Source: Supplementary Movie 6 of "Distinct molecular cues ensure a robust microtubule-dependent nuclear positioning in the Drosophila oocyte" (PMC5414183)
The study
The authors film living, dissected Drosophila egg chambers in culture and use laser ablation and genetics to ask what forces and molecules position the oocyte nucleus. It was already known that between stages 6 and 7 this nucleus normally moves from the posterior of the oocyte to its anterior margin, and that microtubules are needed.

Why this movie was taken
It is one of several long-term laser ablation tests. Before migration began, a pulsed infrared (two-photon, 860 nm) laser was aimed at cytoplasmic spots all around the oocyte nucleus, 40 ms per spot, each about 500 nm wide and 1 µm deep. Fs(2)Ket-GFP (green) labels the nuclear envelope; PH-PLCδ1-RFP (red) labels the plasma membrane. Single panel. The printed clock runs from 0.00 to 5.00 hrs; the methods say follow-up imaging used a spinning disk confocal microscope. The frame interval for this movie is not stated. Scale bar 10 µm.

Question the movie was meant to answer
What happens to the position of the oocyte nucleus over the hours after its surroundings are cut by laser?

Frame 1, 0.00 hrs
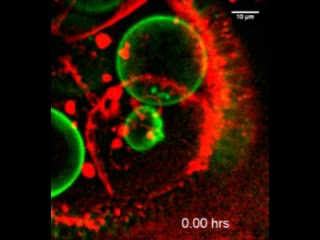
This is the posterior part of an egg chamber: an oocyte joined to its sister nurse cells and enclosed by follicle epithelium. The nurse cells are polyploid, so their nuclei, about 33 µm across, dwarf the 14 µm oocyte nucleus. Ketel-GFP (importin-β) marks the envelopes, and PH-PLCδ1-RFP binds PIP2 in the plasma membranes. In other work, a signal from the posterior follicle cells starts both microtubule reorganisation and nuclear migration. The nucleus first becomes centred, then is mainly pushed by microtubules, partly from centrosomes behind it, to the corner between the anterior and lateral membranes, in about two hours (PMC10814754). Cutting the cytoplasm all around the nucleus tests whether its movement or anchorage survives loss of those links.

At clock zero the oocyte nucleus lies well inside the cytoplasm, separated from the tall follicle cells and slightly closer to the nurse-cell border. That fits a centred nucleus that has not yet migrated, although the large nurse nucleus overlapping the oocyte's border suggests that several depths are combined. Its envelope is continuous and mostly round, with a thickened, pointed fold facing the follicle cells, which could reflect local force or laser damage. Bodies carrying the PH probe, probably PIP2-rich membrane though degradative vesicles that trap RFP are possible, and faint membrane rings surround it; some may be ablation scars, but similar bodies also occur in nurse cells. The cut itself is not visible, and no movement can be judged yet.

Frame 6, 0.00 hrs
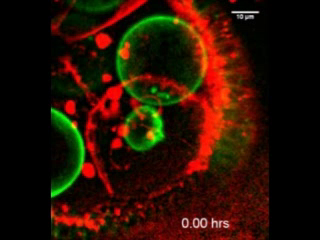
The egg chamber shows no change here. The clock still reads 0.00 hrs, and the oocyte nucleus, its pointed envelope fold, the surrounding PIP2-rich bodies and the nurse-cell nuclei all keep the same positions and shapes. Even the smallest membrane specks have not shifted, although living ooplasm would normally jostle such particles within minutes, so this is most likely one time point held on screen.

The stillness therefore says nothing about whether the cut stalled the nucleus or released it from an anchor. It only fixes the starting point: a nucleus away from the follicle-cell side, with the fold on its envelope facing that side. If microtubules can regrow and push after the cut, later time points should show the nucleus travelling to the oocyte's anterior margin.

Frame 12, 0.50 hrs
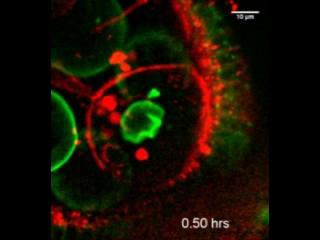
The oocyte nucleus has barely moved in half an hour, but its envelope is being reshaped. The pointed fold at the first time point gives way to shallow scallops by 0.25 hrs and to deep, Ketel-GFP-bright notches by 0.50 hrs. The notches lie on the side facing the follicle cells, while the nurse-cell side stays smoothly curved. In earlier work microtubules growing from centrosomes behind the nucleus push it, and an oocyte nucleus filmed while migrating in the same study carries a similar thickened dent on that side, yet drifts sideways. The notches therefore fit pushing that survived or resumed after the cut, but a dent does not predict where the nucleus will go. A slack or laser-damaged envelope could also buckle, and microtubules are not labelled here.

The ooplasm is still mobile, since PIP2-rich bodies rearrange around the nucleus. Small Ketel-GFP clusters on its nurse-cell side gather into one body, possibly annulate lamellae or envelope fragments. They persist as the overlapping nurse nucleus fades, so they probably belong to the oocyte. The nurse nuclei shift and change sharpness together, suggesting that the chamber tilted or the focus changed, so the nucleus's slight approach to the nurse-cell border is not yet migration.

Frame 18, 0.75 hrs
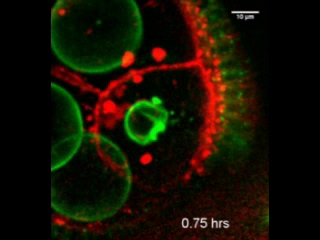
The oocyte nucleus still has not clearly migrated, but the deformation of its envelope persists on the side facing the follicle cells. The separate notches of 0.50 hrs are now a compact, Ketel-GFP-bright mass of folded envelope, with a thin crease crossing the nucleus, while the nurse-cell side is smoother and rounder. A persistent one-sided deformation fits sustained pushing from behind better than a generally slack envelope, though lasting laser damage on that side could look similar.

The nucleus lies about 2 µm closer to the nearest nurse-cell border, yet its distance from the follicle-cell side is almost unchanged. Nurse nuclei have also come into focus, so a changed optical section or chamber tilt could account for this.

The Ketel-GFP body now touches the envelope, and small Ketel-GFP puncta appear in the ooplasm behind the nucleus, possibly annulate lamellae or shed envelope. The PIP2-rich bodies ahead of it have rearranged into a looser cluster, so the ooplasm remains mobile.

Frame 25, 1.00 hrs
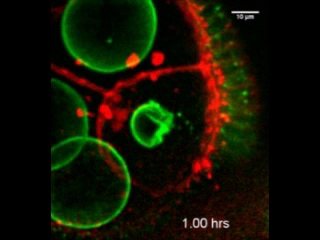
The oocyte nucleus is still being deformed from the follicle-cell side without making headway. Its folds now spread across most of that face, leaving it jagged and partly caved in, and the crease runs into the deepest fold. The nurse-cell side stays smooth and convex. This polarity, now lasting half an hour or more, fits microtubules pushing from behind, although persistent laser damage on that face is not excluded.

The nucleus shifts about 2 µm toward the follicle cells, but the oocyte's borders shift with it by a similar amount, so the chamber has probably moved. Its gap to the nurse-cell border is no smaller, which weakens the case that the approach at 0.75 hrs was early migration.

The Ketel-GFP body that touched the envelope is no longer distinct and may have merged with it or left the plane. Ketel-GFP puncta persist behind the nucleus, while the PIP2-rich body beside it has disappeared, perhaps by leaving the optical section.

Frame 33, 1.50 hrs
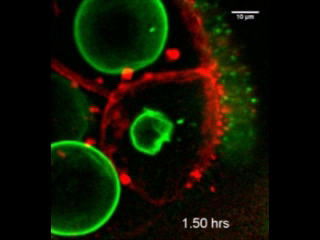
The oocyte nucleus is still being dented from the follicle-cell side, but the folds change form, so its envelope is still under a changing load. The crowded folds of 1.00 hrs give way at 1.25 hrs to a flatter, angular face with a Ketel-GFP-thickened edge and little crease. By 1.50 hrs this face has sharp corners around one deep notch. Such remodelling fits microtubules that regrow and shift their contacts better than a fixed laser scar, though a slack envelope or a change of focus could also alter the pattern.

Progress remains unproven. The nucleus and the oocyte's borders shift together, leaving the nurse-cell border perhaps 1 µm closer, which is within the uncertainty because the nurse nuclei move in different directions, as expected if the chamber tilts.

Behind the nucleus, the scattered Ketel-GFP puncta are replaced by one brighter body, perhaps by clustering. PIP2-rich bodies keep rearranging, so the ooplasm remains mobile.

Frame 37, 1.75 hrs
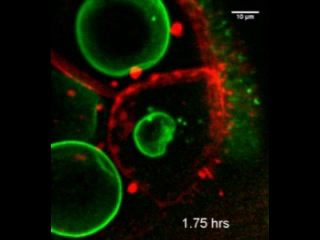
The oocyte nucleus is still being indented from the follicle-cell side. The sharp corners and deep notch of 1.50 hrs give way to a caved-in face lined by a Ketel-GFP-bright mass of folded envelope, while the rest rounds up smoothly. That repeated refolding on one face still fits microtubules pushing from behind, but an envelope relaxing around a damaged patch is also possible.

For the first time, both gaps change in the direction of migration: the nurse-cell border is about 1.5 µm closer and the follicle-cell side about as much farther away. The nurse nuclei shift in step with the oocyte nucleus, however, so the borders may have moved or been cut at another depth. Progress is suggestive, not secure.

The single Ketel-GFP body behind the nucleus is replaced by several puncta, so the clustering suggested at 1.50 hrs was reversible or reflected focus. Another small body lies beside the envelope where a corner projected, perhaps shed from it.

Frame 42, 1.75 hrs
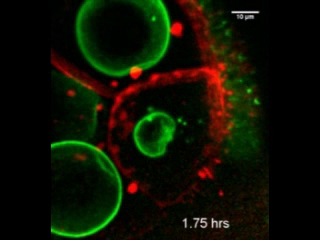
The oocyte nucleus shows no change, because the clock still reads 1.75 hrs and even the Ketel-GFP puncta behind the nucleus and the PIP2-rich bodies ahead of it keep their exact places. In ooplasm that has been rearranging since the start, this means one time point is being held, so it is not evidence that the nucleus has stalled or is anchored.

The held time point does offer a useful comparison. The nurse nuclei, which are not migrating, also carry local deformations: one has a shallow dent beside a PIP2-rich body, and another has a crease in its envelope. A single dent or fold is therefore weak evidence for pushing by microtubules. The stronger argument remains that the oocyte nucleus has been deformed repeatedly on its follicle-cell side. It still lies roughly 9 µm from the nearest nurse-cell border, so migration, if it has begun, is far from complete.

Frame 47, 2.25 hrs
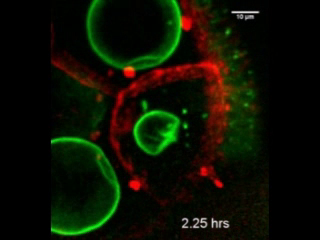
The oocyte nucleus is still being reshaped rather than carried forward. The bulging mass of folds seen at 1.75 hrs becomes a notched face at 2.00 hrs. By 2.25 hrs it is a flattened, angular face with sharp corners and creases running inward from one Ketel-GFP-bright mass. The nurse-cell side stays smoothly curved, so the load, or the weakness, remains on the follicle-cell side. Shifting microtubule contacts would explain this, though not uniquely: the upper nurse nucleus also develops a lens-shaped fold facing the oocyte, beside a PIP2-rich body.

The nurse-cell border is about 1 µm closer, but the follicle-cell side is also 2–3 µm closer, so the oocyte is narrower at this depth. The progress suggested at 1.75 hrs therefore has not held up.

The Ketel-GFP puncta behind the nucleus now form a loose row, and the body beside the envelope detaches, then elongates. The ooplasm is thus still mobile, even though net migration is not evident.

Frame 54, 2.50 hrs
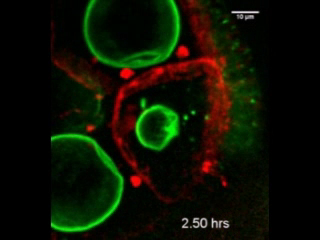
The oocyte nucleus is again refolded on its follicle-cell side without gaining ground. The sharp corners and inward creases of 2.25 hrs give way to a blunter face with a compact, Ketel-GFP-bright fold mass, and the remaining envelope is rounder. This still fits shifting pushes from behind, but both neighbouring nurse nuclei now have folded or flattened, Ketel-GFP-thickened patches facing the oocyte. Envelope slack, or pressure between crowded compartments, could therefore contribute too.

The nucleus moves almost 2 µm sideways, roughly parallel to the nearest nurse-cell border, but the oocyte's outline and the nurse nuclei shift the same way, so most of this is probably chamber drift. Its gap to that border stays near 8 µm, so migration remains unproven halfway through the movie.

Behind the nucleus, the row of Ketel-GFP puncta loosens and regroups, while the elongated body remains close to the envelope. The ooplasm is evidently still mobile, although the sharper membrane at one end of the oocyte suggests a slightly different optical section.

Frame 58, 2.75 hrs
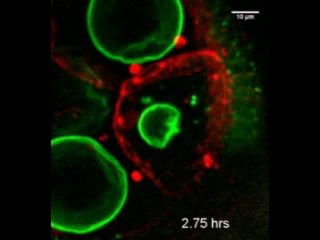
The oocyte nucleus is still held in place while its follicle-cell side is deformed again. The blunt face of 2.50 hrs becomes caved in, with one corner and a short, Ketel-GFP-bright spike projecting toward the follicle cells. Microtubule pushes on either side could leave such a ridge, but a backward pull or a collapsing slack fold could also make it.

The nucleus shifts only about 1 µm, and its gap to the nearest nurse-cell border stays at 7–8 µm, so there is still no net migration. The nurse nuclei move farther than it does, and their folds also rearrange: the upper one's lens-shaped fold becomes a wrinkled crease, and its edge becomes scalloped. Refolding is therefore not unique to the oocyte nucleus, which weakens it as evidence for pushing; the persistent one-sidedness remains the better clue.

Behind the nucleus, separate Ketel-GFP puncta are replaced by a tight cluster several micrometres away, if they are the same bodies. The ooplasm thus probably moves around a nucleus that does not travel with it.

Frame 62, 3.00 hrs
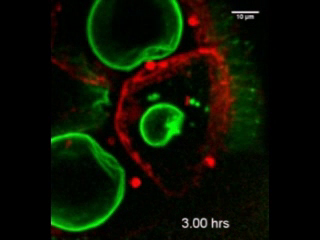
The oocyte nucleus still makes no headway, while its follicle-cell face refolds again. The short spike of 2.75 hrs collapses into a blunter, Ketel-GFP-bright mass set in a notch. One corner now projects toward the follicle cells, and the opposite corner rounds off. The nucleus shifts about 1 µm away from the nearest nurse-cell border, which moves the same way, so the gap stays near 8 µm and the shift is probably chamber drift.

The nurse nuclei deform just as clearly. The upper one gains a broad, pleated dent next to a PIP2-rich body, the lower one's flattened face gathers into several folds, and a jagged envelope edge, probably a third nurse nucleus, comes into view between them. All of these face the oocyte, which suggests local crowding or slack envelopes. Only the oocyte nucleus is deformed on its follicle-cell side, so pushing from behind remains plausible but is apparently not enough to move it.

The elongated Ketel-GFP body becomes two-lobed and the tight cluster behind the nucleus spreads into a line, so the ooplasm remains mobile.

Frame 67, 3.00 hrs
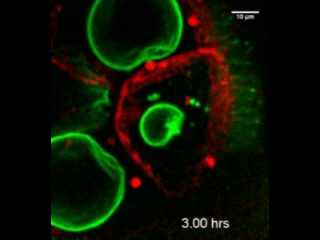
The oocyte nucleus does not change here. The clock still reads 3.00 hrs, and the envelope folds, the line of Ketel-GFP bodies and the nurse nuclei all stay exactly in place. Because the ooplasm has rearranged between every pair of distinct time points, this is one time point being held, and it says nothing about a stall.

The held time point shows where the nucleus stands: about 8 µm from the nearest nurse-cell border and about 10 µm from the follicle-cell side, near the middle of the oocyte at this depth. The oocyte itself has become shorter along this line, from about 41 µm at 1.00 hrs to 35 µm, although the nuclear profile has not shrunk, so the section still passes close to its middle. Tilt or real shortening could explain this, and either can narrow the gaps without migration.

In normal oocytes the nucleus is centred and oscillates before it migrates (PMC10814754), so this one may simply not have started. Balanced pushes could also hold it here, though folds on only one face argue against an even balance, or a push from behind may be too weak. Without labelled microtubules, these cannot be separated.

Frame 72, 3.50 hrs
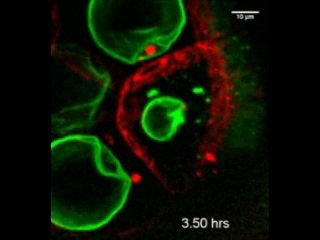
The oocyte nucleus is still reshaped without advancing. It shifts about 2.5 µm, but roughly parallel to the nearest nurse-cell border, and the adjoining oocyte membrane and upper nurse nucleus shift similarly, so this is mostly chamber movement. Its gaps to the nurse-cell and follicle-cell sides remain about 8 and 9 µm.

Its follicle-cell face sharpens into one corner by 3.25 hrs, then carries a jagged, Ketel-GFP-bright fold mass. A small PIP2-rich body comes to lie against that corner, perhaps by chance.

The nurse nuclei now deform more strongly. The lower one's pleats open into a deep pocket, and a PIP2-rich body comes to lie over the upper one's dent, either cupped by it or overlapping in depth. Such pockets suggest slack envelopes yielding to local pressure, further weakening refolding alone as evidence for microtubule pushing; its one-sidedness remains compatible with pushing. The line of Ketel-GFP bodies behind the oocyte nucleus condenses, so the ooplasm remains mobile.

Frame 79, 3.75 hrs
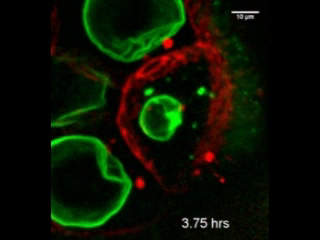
The oocyte nucleus makes at most a slight advance while its deformation spreads. It lies just under 1 µm closer to the nearest nurse-cell border and about 1 µm farther from the follicle-cell side, the direction of migration, but a similar gain at 1.75 hrs was not sustained. Its Ketel-GFP-bright folds become a broader mass on the follicle-cell side, and finer creases now appear near the opposite, usually smooth face. Forces from more than one side, or general envelope slack, would explain this better than a push only from behind.

The PIP2-rich body at the nucleus's corner shifts with it, so their contact may be more than chance. In contrast, the body over the upper nurse nucleus moves about 7 µm along its edge, and the dent it occupied becomes a flatter, pleated face. This favours local pressure on a slack envelope, though a changed depth could contribute. The lower nurse nucleus keeps its pocket. The larger Ketel-GFP bodies become more compact, so the ooplasm is still rearranging.

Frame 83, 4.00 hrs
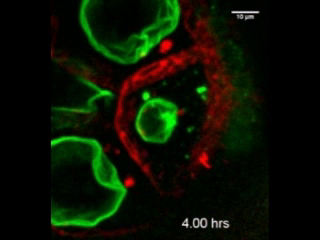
The oocyte nucleus keeps the small gain of 3.75 hrs and perhaps adds to it, but this is not yet clear migration. It shifts about 2 µm toward the nurse-cell side. The nearest border and both large nurse nuclei also move that way, leaving only about 0.5 µm of relative gain at most, within the uncertainty. A weak push from behind is possible, but chamber drift explains most of the shift.

Its Ketel-GFP-bright folds condense into a smaller mass still facing the follicle cells, while the rest of the envelope turns angular. The PIP2-rich body stays beside the same corner but elongates.

The nurse nuclei distort more: the upper one's pleats become jagged, the lower one's corner sharpens beside a PIP2-rich body, and the third draws out a hooked point toward the oocyte, against the general drift. Local pulling, cytoplasmic pressure, slack envelopes or a changed depth could produce this, so angular shape alone is not specific to force on the oocyte nucleus.

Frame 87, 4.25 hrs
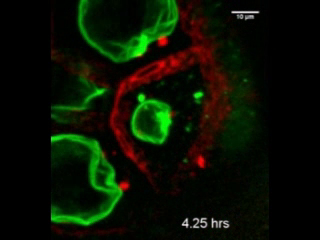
The oocyte nucleus may be edging toward the nurse cells, while the load or weakness on its follicle-cell side persists. It moves about 2 µm that way, and the oocyte border ahead moves most of that distance too, leaving a relative gain of roughly 0.5 µm and a gap near 7 µm. This adds to the small gains at 3.75 and 4.00 hrs, each of which is within the uncertainty. The oocyte has not lengthened: its front and follicle-cell sides shift together, while most Ketel-GFP puncta behind the nucleus shift less. A slow push from behind or a slight tilt could both do this.

The Ketel-GFP-bright folds spread along a flatter rear face, and the side facing the nurse cells rounds up again, so part of the angular outline was temporary. A push from behind or a slack, damaged patch could do this. The PIP2-rich body behind and the Ketel-GFP body ahead travel with the nucleus, which suggests attachment or shared flow.

The upper nurse nucleus also gathers its pleats into a bright mass near a PIP2-rich body, and the third keeps its pointed face with a less marked hook, so refolding remains general.

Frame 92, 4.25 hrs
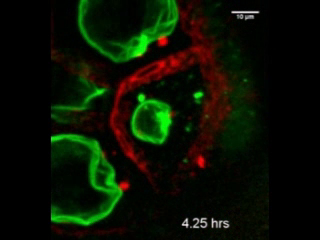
The oocyte nucleus does not change here. The clock still reads 4.25 hrs, and the rear fold mass, the Ketel-GFP bodies and the nurse nuclei all stay exactly in place. In ooplasm that has rearranged between distinct time points, this is one time point being held, not evidence of a stall.

The held time point shows that the nucleus is no longer quite central at this depth: about 7 µm separates it from the nearest nurse-cell border and roughly 11 µm from the follicle-cell side, compared with about 8 and 10 µm at 3.00 hrs. The gap ahead has closed by 1.5–2.5 µm, depending on direction, while less than 1 µm has opened behind, so the oocyte has shortened slightly as well. A weak push toward the nurse cells could produce the asymmetry, but so could tilt, particularly as the follicle-cell border is diffuse. A convincing migration would continue until the nucleus meets a membrane.

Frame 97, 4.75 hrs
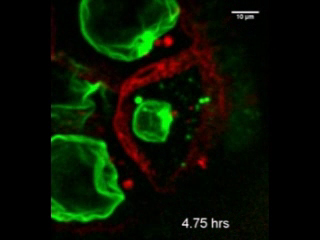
The oocyte nucleus comes slightly closer to the nurse-cell border without travelling itself: by 4.75 hrs it has moved less than 1 µm. The gap ahead narrows to about 6 µm from the membrane's brightest line, mainly because that border moves toward the nucleus. The neighbouring nurse nuclei shift the same way, by 1–2 µm, so crowding, oocyte shortening or tilt explains this step better than migration.

The envelope is still being remodelled. Its Ketel-GFP-bright folds condense on the follicle-cell side by 4.50 hrs. The nucleus then becomes boxy, with two sharp rear corners and a faint crease across it. A persistent push from behind could do this, but so could a slack, damaged patch. The PIP2-rich body stays at the fold mass, making attachment there more likely, and the Ketel-GFP body ahead also remains close. In contrast, the lower nurse nucleus's corner slides away from its PIP2-rich body, so that contact was transient. The third nurse nucleus gains more folds, showing again that refolding is general.

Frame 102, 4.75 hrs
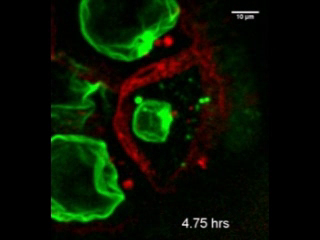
The oocyte nucleus does not change here. The clock still reads 4.75 hrs, and the boxy envelope, its fold mass, the PIP2-rich body beside it and even the faintest Ketel-GFP puncta stay exactly in place. This is one time point being held, so it shows neither a stall nor anchorage.

It does show how the nucleus sits against the anterior margin. The PIP2-labelled nurse-cell border is broad, probably because the membrane slants through the optical section: its brightest line is about 6 µm from the nucleus, but only 2–3 µm of clear ooplasm separates the nucleus from its inner edge. The true distance therefore depends on depth. Roughly 10 µm of ooplasm lies behind the nucleus, which does not touch the margin here. This position alone cannot separate a slow push from oocyte shortening or tilt.

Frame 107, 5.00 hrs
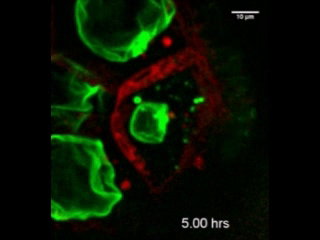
The oocyte nucleus ends the movie close to the nurse-cell side, but it does not visibly reach the anterior margin. It shifts about 1 µm that way together with the oocyte border ahead and the lower nurse nucleus, so this last step is chamber drift, and about 3 µm of clear ooplasm remains ahead. The Ketel-GFP-bright mass persists on the follicle-cell face, with sharper corners and a fainter central crease. The PIP2-rich body stays against it, strengthening the case for attachment.

Over five hours, the nucleus is repeatedly deformed, mostly from behind, but completes no migration. From 3.50 hrs the gap ahead closes by roughly 2.5–3 µm, while only about 1 µm opens behind. Meanwhile the oocyte shortens through the nucleus from about 41 µm at 1.00 hrs to 32 µm, so a slow advance and a border moving inward both contribute, in proportions this section cannot settle. Normal migration takes about two hours (PMC10814754), so the cut may have weakened or delayed the push without abolishing it. However, laser damage, slack envelopes like those of the nurse nuclei, or arrested development in culture could also explain this, and the movie includes no uncut control.

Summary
The oocyte shares a cyst with polyploid nurse cells. In other work its nucleus is first centred, then is mainly pushed by microtubules, partly from centrosomes behind it, to the corner between anterior and lateral membranes in about two hours (PMC10814754). Here the cytoplasm around the nucleus was cut before that migration, and Ketel-GFP reports the envelope's response. At 0.00 hrs the nucleus lies well inside the ooplasm with one pointed fold. By 0.50 hrs deep notches mark its follicle-cell side, and that face refolds throughout, as pushing from behind, laser damage or envelope slack could explain. The gap to the nearest nurse-cell border narrows from about 10 µm at 1.50 hrs to 8 µm at 3.00 hrs and 6 µm at 5.00 hrs, when about 3 µm of clear ooplasm remains ahead. Over the same period the oocyte shortens: its length through the nucleus falls from about 41 µm at 1.00 hrs to 35 µm at 3.00 hrs and 32 µm at 5.00 hrs, although the nucleus keeps its size. From about 1.75 hrs the nurse nuclei also crease, becoming strongly folded by 4.00 hrs, so envelope deformation is not confined to the cut oocyte.

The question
After the cut, the oocyte nucleus neither collapses onto the posterior cortex nor visibly docks at the anterior margin within five hours. Until 3.50 hrs it mostly moves with the oocyte's borders. From then to 4.75 hrs it shifts about 2 µm toward the nurse cells relative to them, and only about 1 µm opens behind it. This could be a slow, weak push, tilt, or oocyte shortening, and is not secure migration. The movie answers the question partly: it shows the final position, but not whether the cut caused the lack of clear migration. In other movies of the study, nuclei displaced along the lateral membrane, or hit directly by the laser, reach or approach the anterior-lateral corner within about four to seven hours, so five hours may be too short to call a failure. The 1.00, 3.00, 3.50 and 5.00 hrs frames show this best; 0.00 hrs combines depths. There is no uncut control, microtubule label or visible cut, and the membrane label fades, so late borders are less exact.

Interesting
The nurse nuclei progressively fold, mainly facing the oocyte, between 1.75 and 5.00 hrs. Similar folds appear in the study's movies of nuclei that do migrate, so they are neither specific to this cut nor enough to stop migration. They could reflect volume loss, local pressure or culture and imaging stress. Uncut chambers imaged at low light dose, with nuclear volumes and a viability dye, would test this.

The oocyte's section shrinks, whereas it widens in the lateral-migration movie. Tilt, volume loss or arrested growth could explain it. The shortening in this plane is clear; a volume change is a guess. Three-dimensional outlines over time would decide.

Ketel-GFP bodies persist in the ooplasm, as in the lateral-migration movie, so they need not be laser debris. They could be annulate lamellae, which hold nuclear pore complexes in metazoan oocytes and early embryos (PMC4967450), or shed envelope. Nucleoporin labelling with electron microscopy would identify them.

A PIP2-rich body approaches the nucleus from 2.75 hrs and stays beside its rear fold mass from 3.50 to 5.00 hrs, moving with it. It may be membrane tethered to the envelope, or carried along microtubules. I am moderately sure of the association. Volume imaging with microtubule and centrosome markers, then ablation of the body, would test whether it bears force.

